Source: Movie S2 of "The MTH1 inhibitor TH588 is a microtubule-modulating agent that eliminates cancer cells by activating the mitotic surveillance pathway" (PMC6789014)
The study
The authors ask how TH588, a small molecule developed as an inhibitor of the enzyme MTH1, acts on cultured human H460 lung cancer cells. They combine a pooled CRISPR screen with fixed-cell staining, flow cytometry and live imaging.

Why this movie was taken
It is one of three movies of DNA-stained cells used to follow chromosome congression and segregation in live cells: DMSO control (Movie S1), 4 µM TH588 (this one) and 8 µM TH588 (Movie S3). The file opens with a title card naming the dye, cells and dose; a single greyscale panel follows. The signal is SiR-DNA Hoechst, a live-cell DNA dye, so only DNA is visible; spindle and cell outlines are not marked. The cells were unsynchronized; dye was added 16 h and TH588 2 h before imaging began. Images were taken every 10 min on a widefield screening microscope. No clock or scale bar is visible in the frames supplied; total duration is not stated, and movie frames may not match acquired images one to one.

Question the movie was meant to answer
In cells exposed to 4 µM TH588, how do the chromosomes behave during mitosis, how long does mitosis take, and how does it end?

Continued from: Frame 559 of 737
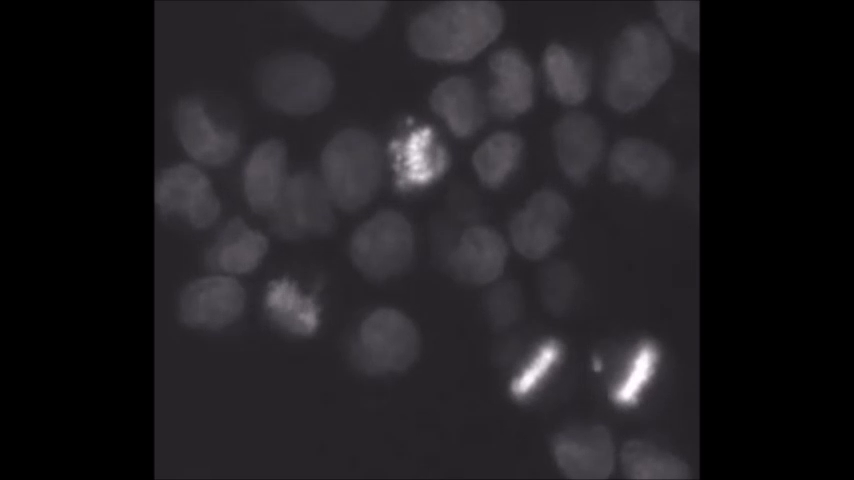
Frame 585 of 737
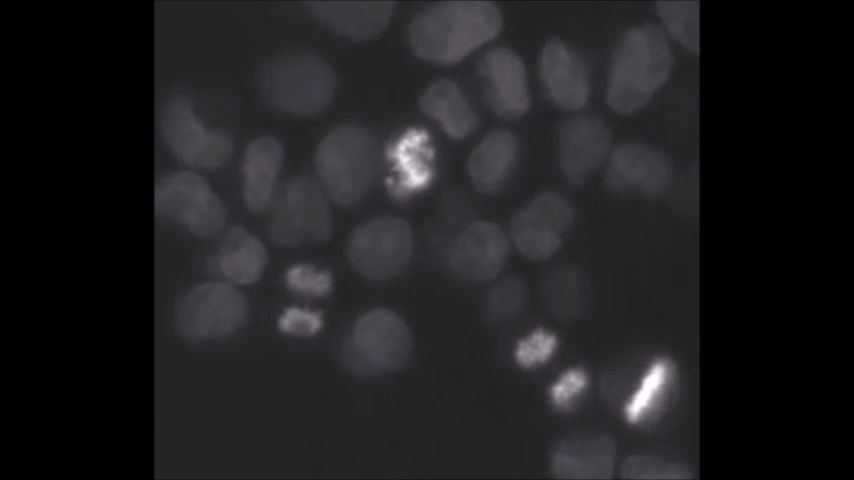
The nearer distant cell finally satisfies its checkpoint, consistent with its last straggler having been captured. Its plate, with no visible outlier, splits between two successive images into two sister sets that move apart without a visible bridge or laggard. At about 4.3 frames per image it was held for nearly seven hours, so long arrest at 4 µM TH588 can still end in apparently clean anaphase. Its neighbour stays in metaphase: its outlying chromosome shifts, dims and is almost lost, probably by leaving focus, since the plate does not split.

The cluster cell also divides. Its fuzzy band opens into a radial rosette for several images, then parts into two compact sets, so a turning spindle with a face-on plate explains its earlier shape better than unstable alignment. It took about two hours and forty minutes, a moderate delay.

The companion remains a granular, condensed mass with no separation or decondensation. Scattered chromatids or unattached chromosomes probably keep its checkpoint active.

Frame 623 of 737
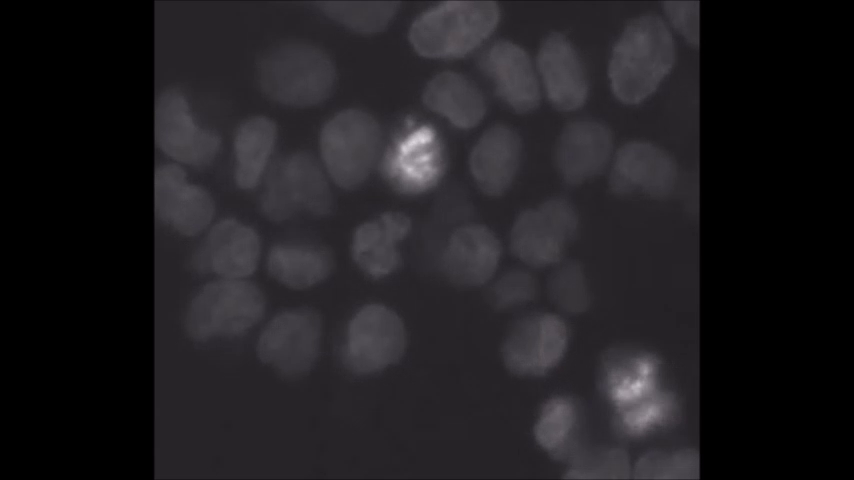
The last distant metaphase cell finally loses its plate, after roughly ten hours in mitosis. The plate stays narrow and single while a faint piece of chromatin reappears near one pole, then between successive images it becomes two ragged, hazy masses lying to either side of the old plate. This is probably anaphase, perhaps by gradual loss of cyclin B or late checkpoint satisfaction. The straggler is seen outside the plate shortly before the split, so missegregation is likely; in U2OS cells, TH588 lets some divide with uncongressed chromosomes still at the poles (PMC8657032). Cohesion fatigue could look similar, so decondensation must decide.

The companion spreads into a round granular mass, then shows short bars and an outlying piece. Its chromatin remains condensed, so it has not exited mitosis.

The two cells that divided earlier decondense their chromosomes. The cluster cell's daughters form single nuclei, one slightly notched, but the nearer distant cell's daughters are unequal in size, and the larger has a crease; uneven segregation, a folded nucleus or overlap could explain this. A smooth central nucleus turns lobed and gapped, probably entering mitosis.

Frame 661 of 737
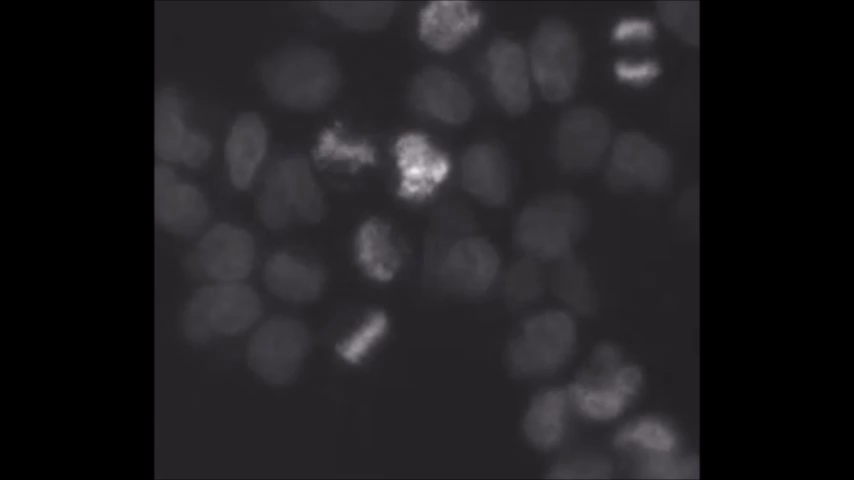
The last distant arrested cell really did exit through anaphase. Its two hazy masses move apart into separate sets and lose contrast as chromatin decondenses, so cohesion fatigue without exit is now unlikely. One daughter re-forms as a cluster of lobes on its pole-facing side, where the straggler had lain, probably because chromosomes were scattered or missegregated when the envelope closed; the other is too blurred to judge.

Five more cells enter mitosis, and most form plates quickly. The upper-corner cell aligns its chromosomes and splits cleanly, about 80 minutes after condensing. The cell below the central one holds a straight plate with no obvious straggler. The top and central cells form plates, then look granular and broad, which fits turning spindles, though lost alignment is possible. The companion's neighbour has just gathered a loose, bent plate.

These later cells seem less impaired than the earliest ones, perhaps because active drug is declining, though cell-to-cell variation could explain it. The companion remains condensed and granular after about 21 hours.

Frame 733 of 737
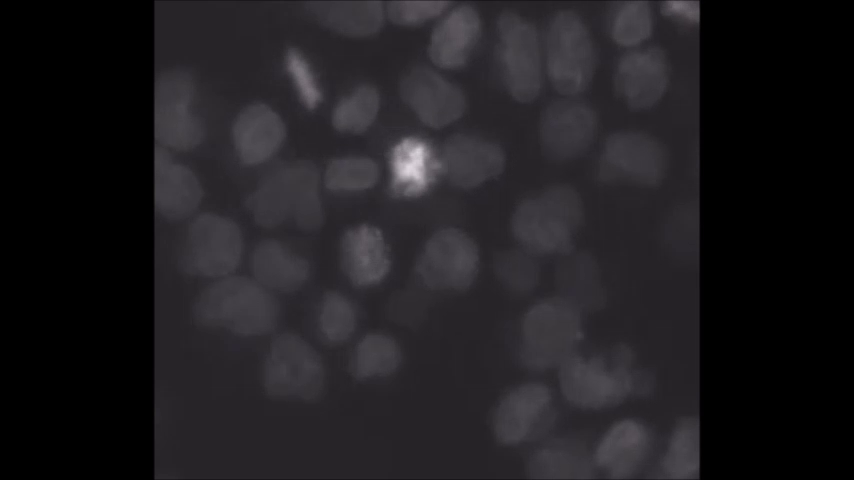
The late-entering cells mostly satisfy their checkpoints and divide. The cell below the central one separates its sisters cleanly about an hour after condensing; the companion's neighbour straightens its bent plate, then splits; and the top cell parts into two sets, supporting a turned spindle over lost alignment. Their daughters re-form single nuclei with no obvious micronuclei, though the field edge crops one. An upper nucleus condenses and builds a plate in about 20 minutes, so congression remains fast in some cells, but it has not split by the end. Another cell, mostly cut off by the upper corner, also condenses.

The central cell stays condensed and granular for nearly three hours more, over four hours in all. A brief spindle turn no longer explains this: it is delayed, with scattered chromosomes or a plate held face-on.

The companion never exits on camera, about 24 hours after it entered mitosis. Its chromatin forms a three-armed mass, suggesting a multipolar spindle, perhaps from poles fragmenting during long arrest, then draws into a smaller, brighter block. Early death or a changed viewing angle could explain that compaction.

At 4 µM, outcomes thus range from prompt division to unresolved arrest; the distant cell's daughter remains lobed, with small round bodies beside it that may be micronuclei, a probable cost of late exit.

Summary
H460 cells must attach every chromosome to a bipolar spindle before the checkpoint permits anaphase. At 4 µM TH588 most cells assembled a plate, but several left chromosomes near the poles; the spindle itself was never visible. A new image appears about every 4.3 frames, so at 10 minutes per image the footage spans about 25 hours. All cells began in interphase (frame 91). The first mitotic cell stalled by frame 187 with stragglers. By frame 331 a neighbour was in anaphase about 70 minutes after condensing, while the second mitotic cell kept polar chromosomes and divided after more than six hours (frames 439–481). Two distant cells exited after nearly seven and about ten hours (frames 585–661), an edge cell after five (frame 481), two others after more than three, and one after about two hours forty minutes; the rest that divided took about one to one and a half hours. The first cell lost its plate from frame 503, about 15 hours after entry, and was still condensed at frame 733, about 24 hours after entry. Later entrants mostly divided, though one remained delayed for over four hours.

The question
Chromosomes usually reach a plate, but congression is often incomplete: stragglers are clear at frames 331, 439 and 559. Mitosis lasts from about one hour to more than ten, and in one cell at least 24. Of 19 cells seen entering before the last hours, 17 ended in two-way anaphase, usually without visible bridges or laggards (frames 331, 503, 585), sometimes with a lobed or unequal daughter (623–733). I saw no unambiguous slippage or death. In the DMSO movie, imaged at the same cadence, about a dozen divisions mostly took 40–60 minutes, one about two hours, without lasting polar chromosomes; at 8 µM four early entrants stayed condensed to the end, most with chromosomes around a plate. The delays therefore track TH588 dose, within the limits of one field each. In the paper's EB1 movies, interphase comets shorten by about a third within minutes of TH588 and hardly change in DMSO. In U2OS cells TH588 slows spindle microtubule turnover and locks polar chromosomes into premature end-on attachments (PMC8657032), which would explain plates with polar stragglers. DNA alone cannot confirm attachments or checkpoint activity here.

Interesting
First, straggler number did not predict outcome. The second cell had more polar chromosomes than the first, yet divided; the first kept fewer and never exited. Persistence or attachment type may matter more. Confidence is moderate, with only two cells; image Mad1 or Mad2 at kinetochores alongside cyclin B.

Second, the first cell's plate broke into granules, then a three-armed mass. In other cells, prolonged metaphase scatters chromosomes through partial cohesion loss, with centriole separation, and both Wapl depletion and damped microtubule dynamics reduce or delay it (PMC3149067). Scattering after some 15 hours would fit weak pulling under TH588, but confidence is low. Label centromeres and centrosomes, and test whether depleting Wapl delays the scattering.

Third, timing of entry mattered more than dimness. The nine cells entering by about frame 405 had a median near five hours; the next ten, near 80 minutes. Two very dim cells divided promptly, but so did bright ones, and the dim central cell was delayed. Active drug may decline. Dye toxicity is a poor explanation, because the DMSO cells carry the same dye, and SiR-DNA causes anaphase bridges without lengthening mitosis in other lines (PMC10509460). Confidence is low to moderate; replenish TH588, measure drug over time, and compare with a histone H2B reporter.

